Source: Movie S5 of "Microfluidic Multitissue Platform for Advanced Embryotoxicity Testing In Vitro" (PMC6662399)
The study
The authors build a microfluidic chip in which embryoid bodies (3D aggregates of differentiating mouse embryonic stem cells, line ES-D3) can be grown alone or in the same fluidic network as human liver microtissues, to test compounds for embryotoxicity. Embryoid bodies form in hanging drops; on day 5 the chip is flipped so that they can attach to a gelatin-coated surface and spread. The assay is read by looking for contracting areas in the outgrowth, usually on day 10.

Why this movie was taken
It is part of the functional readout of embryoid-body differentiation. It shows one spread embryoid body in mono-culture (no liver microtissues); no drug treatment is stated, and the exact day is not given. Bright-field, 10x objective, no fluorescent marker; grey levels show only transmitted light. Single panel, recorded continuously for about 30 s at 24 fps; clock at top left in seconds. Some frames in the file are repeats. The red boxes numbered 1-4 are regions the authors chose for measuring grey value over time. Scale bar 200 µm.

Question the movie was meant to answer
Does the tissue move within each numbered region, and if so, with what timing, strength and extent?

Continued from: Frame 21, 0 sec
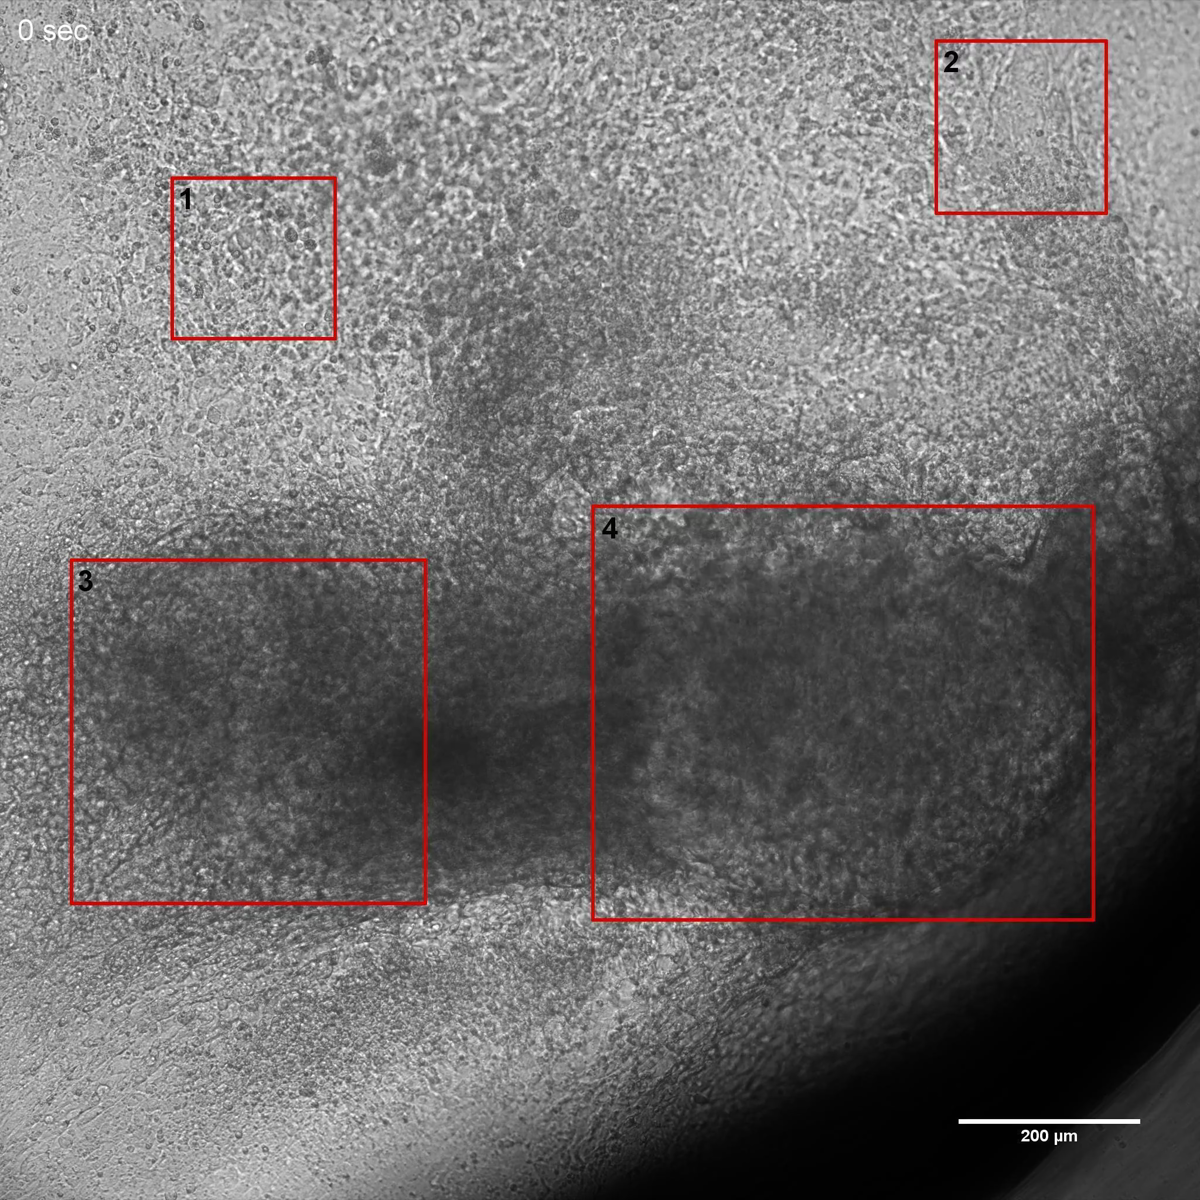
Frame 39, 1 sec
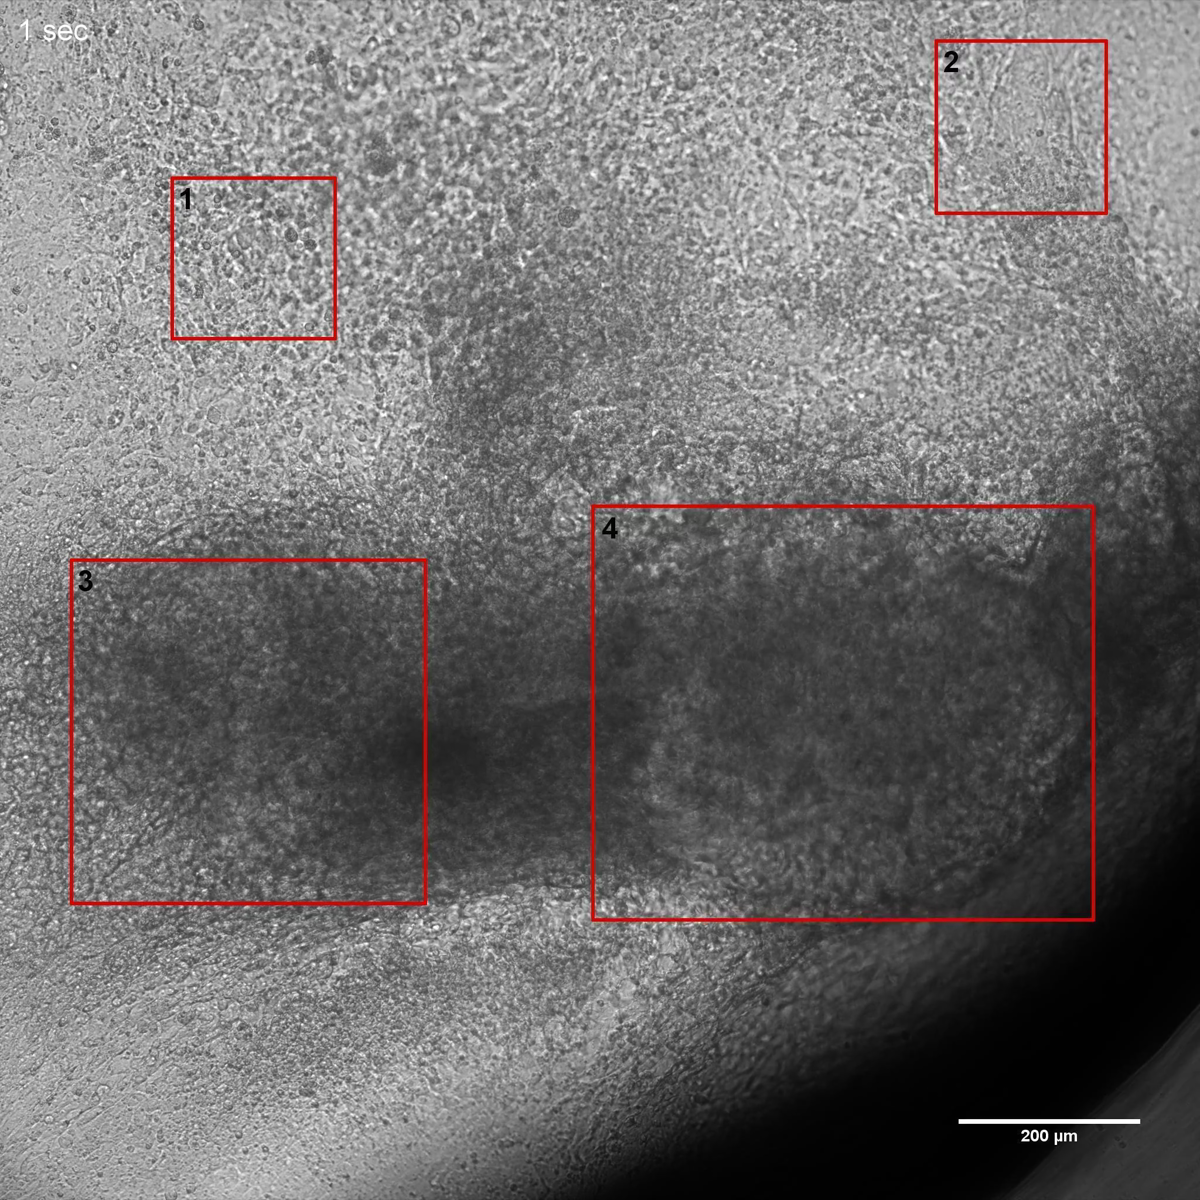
The muscle in region 4 finishes relaxing, rests, and then starts a second contraction, while region 2 twitches during that rest. About 0.3 s after region 4 began its last beat, the thin patch in region 2 shortens by 1 to 2 µm and recoils within about 0.2 s. Its cells move away from region 4, opposite to the slight tug they feel when region 4 contracts, so this is muscle of region 2's own rather than drag. The delay is long for tissues some 600 µm apart if cardiomyocytes connect them directly; slow conduction through poorly coupled cells, or a separate pacemaker, could both explain it.

Region 4's pause of roughly half a second is probably diastole: calcium stays low while pacemaker-like currents and calcium cycling bring some cells back to threshold. At the very end its texture changes abruptly, again first in the lower half, before the outgrowth above the mound moves. The repeated starting side suggests that the pacemaking cells lie there. The two onsets are about 0.9 s apart, the first hint of rhythm.

Region 3 does not contract after this beat of region 4, and region 1 stays still.

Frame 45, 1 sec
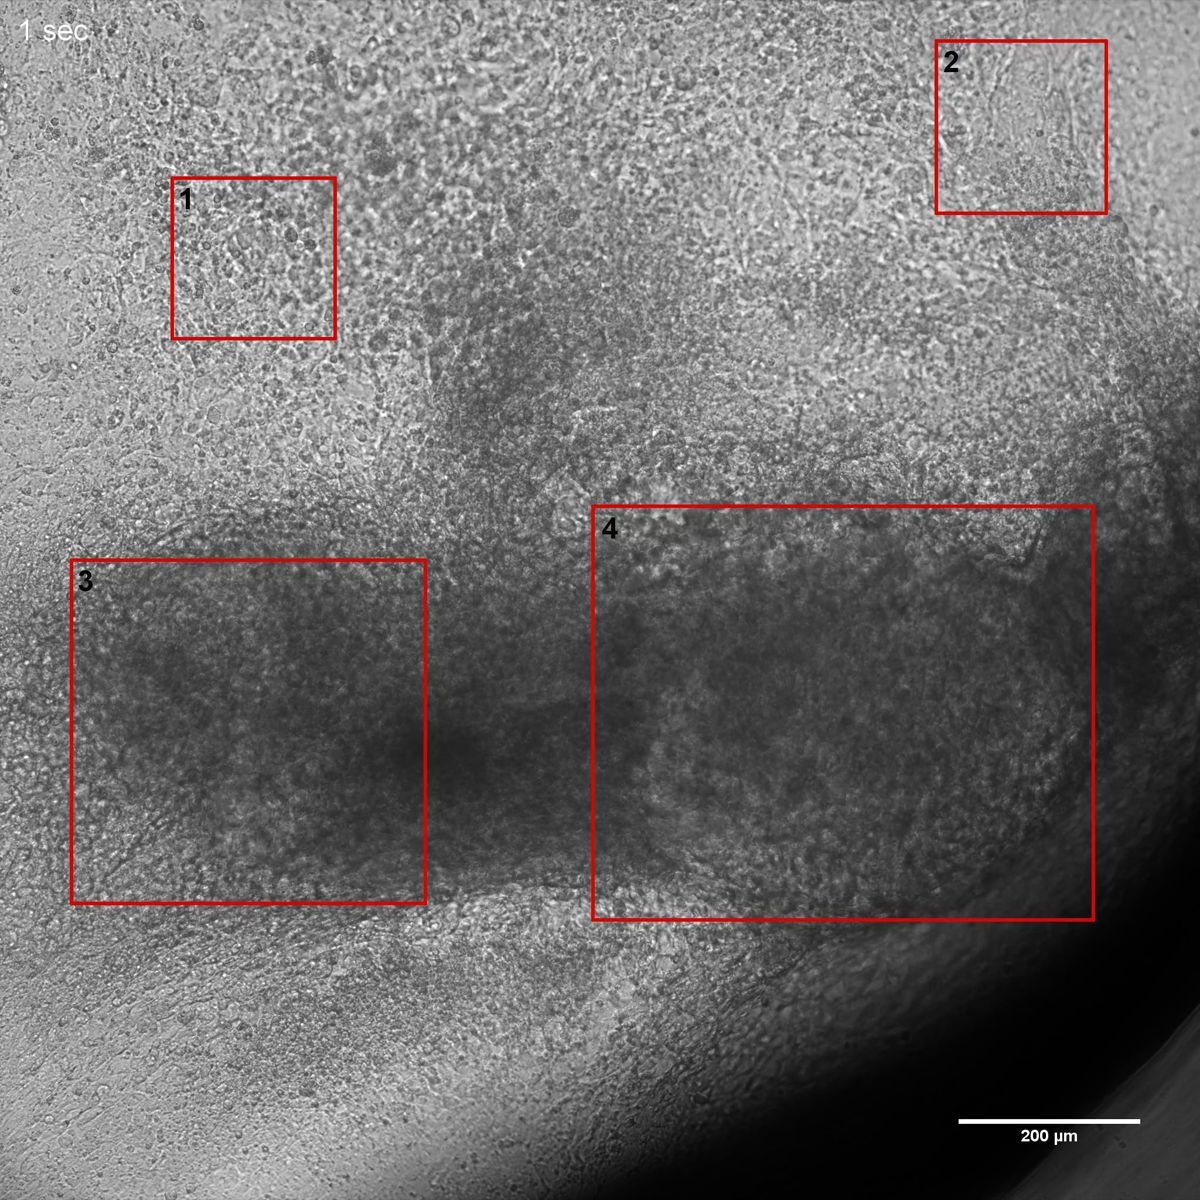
The muscle in region 4 completes most of a second contraction, and region 3 begins one of its own as region 4 relaxes. Region 4 first draws inward: the notch in its upper margin moves 8 to 9 µm toward the interior and the border away from the bridge about 10 µm. Within about two tenths of a second these structures move back nearly to their starting positions and the texture becomes granular again. The return of the same parts along the same paths is what a twitch followed by elastic recoil predicts. Two beats about 0.9 s apart make spontaneous, repeated excitation of connected cardiomyocytes the best explanation.

In region 3, the bridge side is first tugged toward region 4 and then released. At the end of the interval the mound itself contracts, as its lower part and bridge side draw toward its own interior. This comes about 0.2 s after region 4 began, when region 4's pull has mostly gone, so drag cannot produce it. Region 3 may be excited through the bridge after a slow passage, or may have its own pacemaker. The order region 4 then region 3 needs repeating before it means coupling. Region 2 shows only a slight tug, and region 1 is still.

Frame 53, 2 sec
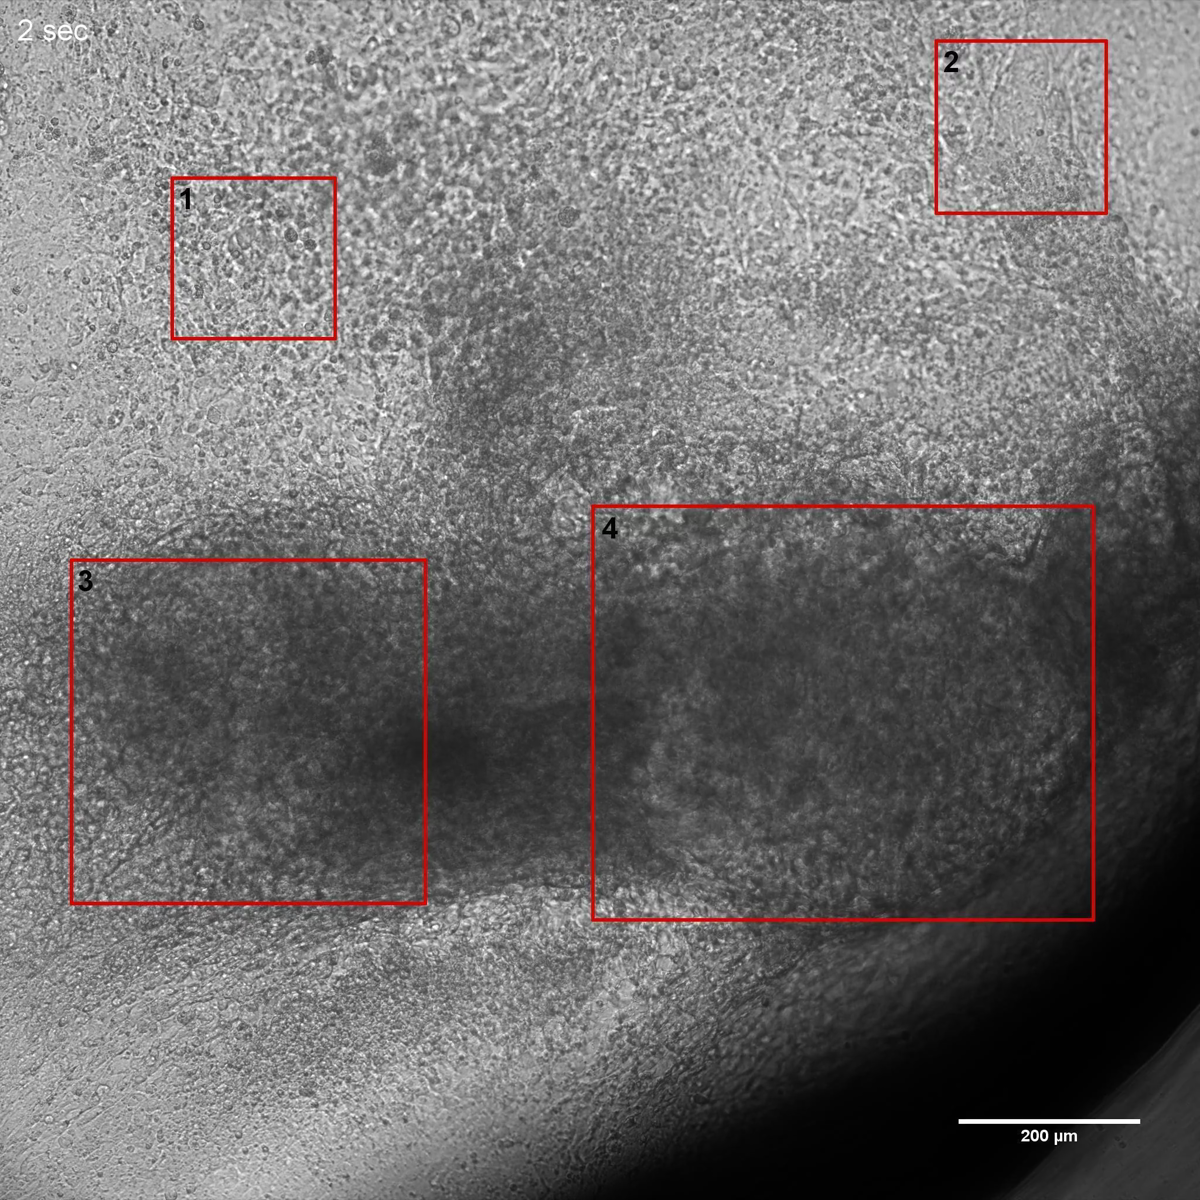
Three patches of muscle now act in turn while region 4 rests. Region 3 reaches full contraction: its lower part is pulled up by about 4 µm, its upper part down by about 1 to 2 µm, and its two sides inward, before all recoil within about 0.2 s. Such convergence on the mound's own centre marks an independent source of force. Region 2 twitches at almost the same moment, its cells shifting 2 to 3 µm and recoiling quickly.

Region 1, still until now, then makes its first movement. A cluster less than about 100 µm across tightens by roughly 0.5 µm, its cells converging from several sides while the surrounding outgrowth does not follow. The movement is tiny but sharp and inward, so this is probably a very small group of weak or poorly aligned cardiomyocytes.

Region 4's border stays within about 1 µm of rest, so it is not dragging the others. Region 2 has now followed two successive beats of region 4 after a delay of about 0.3 to 0.4 s, whereas region 3 followed only the second. That could mean that excitation from region 4 reaches region 3 through a path that often fails, or that the patches simply have different rhythms.

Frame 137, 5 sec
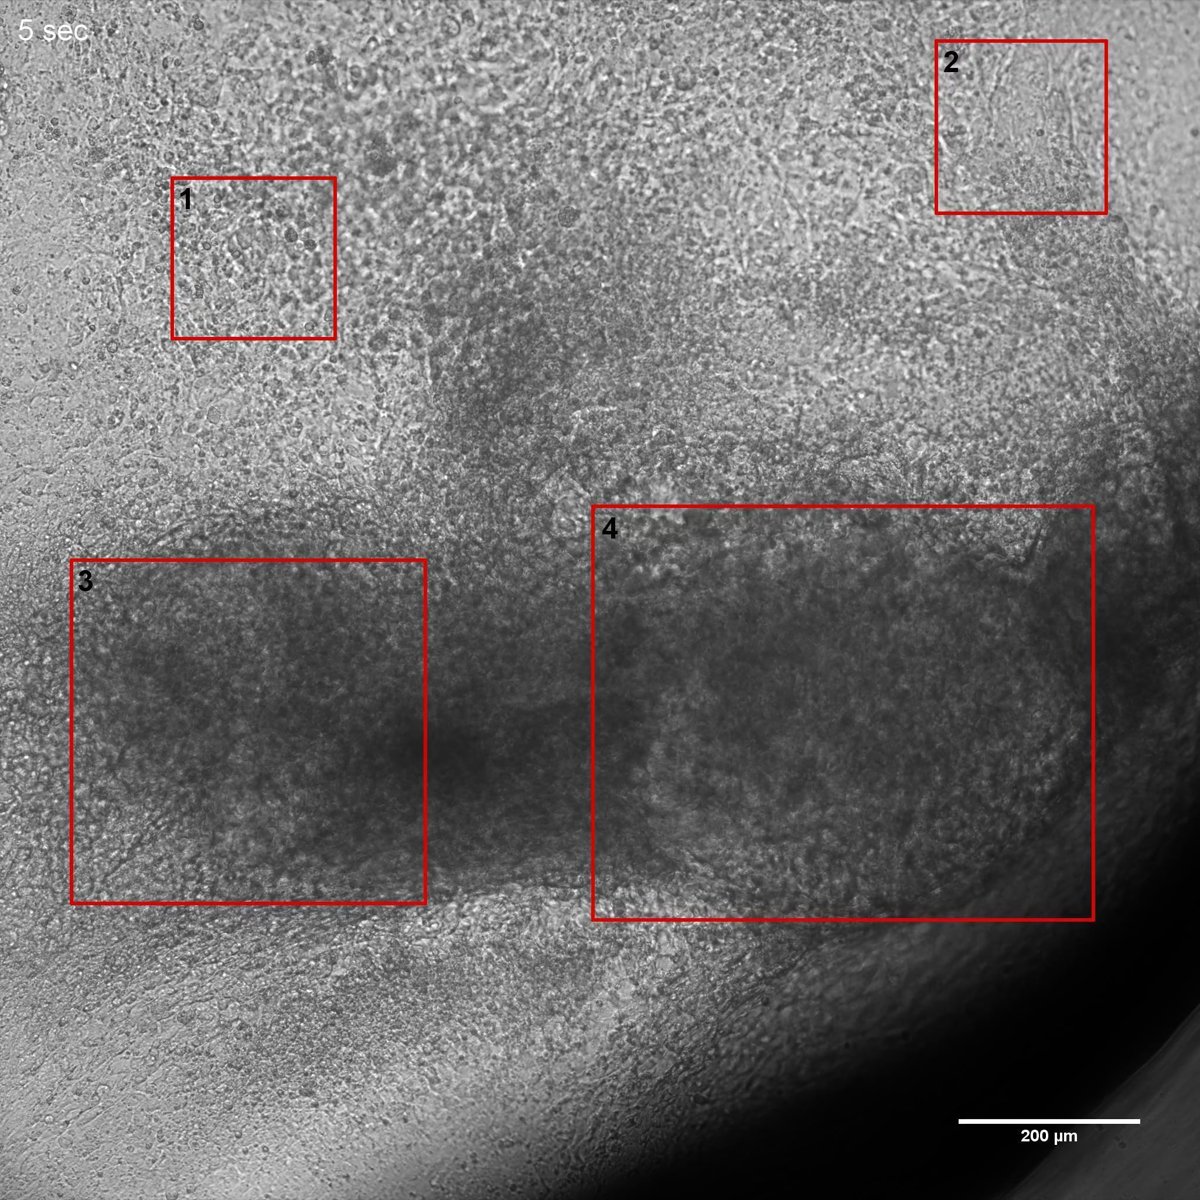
All four patches of muscle keep beating, and a pattern between them appears. Region 4 contracts four times, about 0.9 s apart, and returns each time to the same resting border within a fraction of a micrometre. Region 2 follows each of the first three beats after about 0.3 s. Region 3 contracts after the second beat and is contracting again now, about 0.2 s after the fourth, but skips the first and third. Region 1 relaxes from its first contraction and makes one more, slower twitch lasting about 0.4 s, roughly 2.8 s after the last.

Equal rates and a steady delay suggest that regions 4 and 2 are coupled, or at least that one entrains the other. Region 3 answering every second beat resembles 2:1 conduction block, in which tissue has not recovered excitability when every other impulse arrives; a slower pacemaker entrained by region 4 would look the same. In cultured cardiomyocytes joined by fibroblasts, conduction is delayed more with each fibroblast in the path (PMC3123623), so non-muscle tissue could produce long delays here. Rhythmic pulling through the bridge is another possible link.

Stable resting margins suggest that adhesions and matrix store the strain elastically.

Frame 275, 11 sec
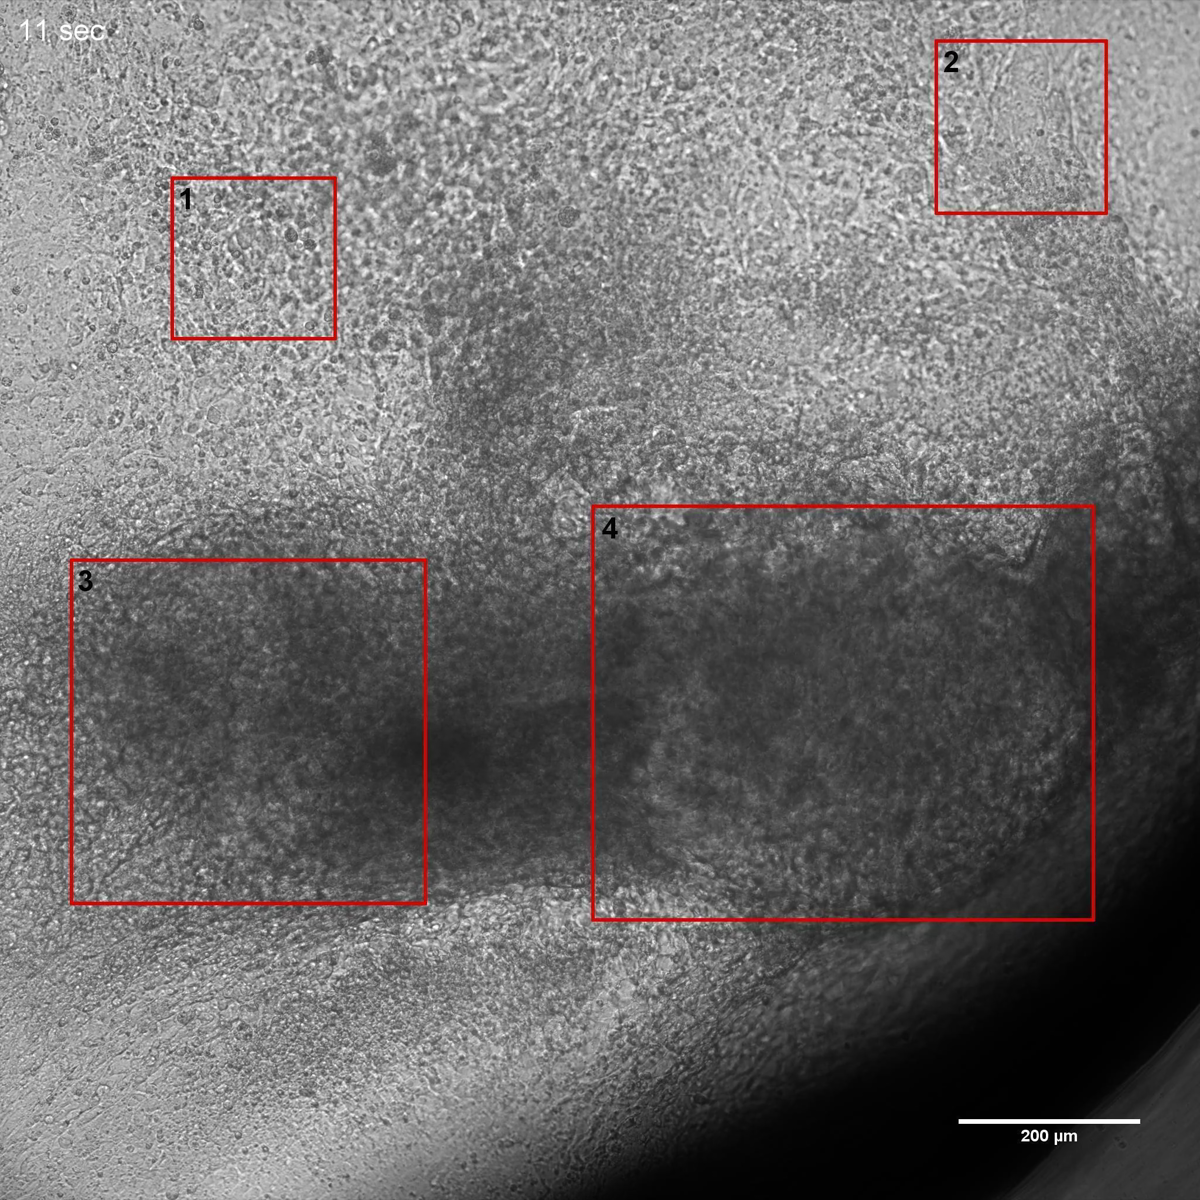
The muscle patches continue to beat through this interval, but the record of their timing breaks down from about 8 to 10 s. Until then region 4 contracts about every 0.9 s, region 2 follows each beat and region 3 every second one. Then twitches of every region crowd together and become extremely brief; even region 1, whose slow twitch otherwise lasts about 0.4 s, shows two that flash past in a single frame. Four patches with different rhythms are unlikely to shorten their twitches at the same moment, so frames were probably lost and normal beats compressed. A burst of premature beats in all four cannot be fully excluded, but it would have to speed up relaxation everywhere too.

Afterwards the tissue looks as before. Region 4 contracts, rests, and region 3 and region 2 then contract together about 0.35 s after its onset. About 0.8 s after that onset region 4 shortens again, and in the current frame it is mostly relaxed, its notch still 1 to 2 µm inward.

The resting shape has not changed, so nothing points to contracture or detachment. The repeated twitches of regions 2 and 3 show that functional muscle is spread over several parts of the outgrowth.

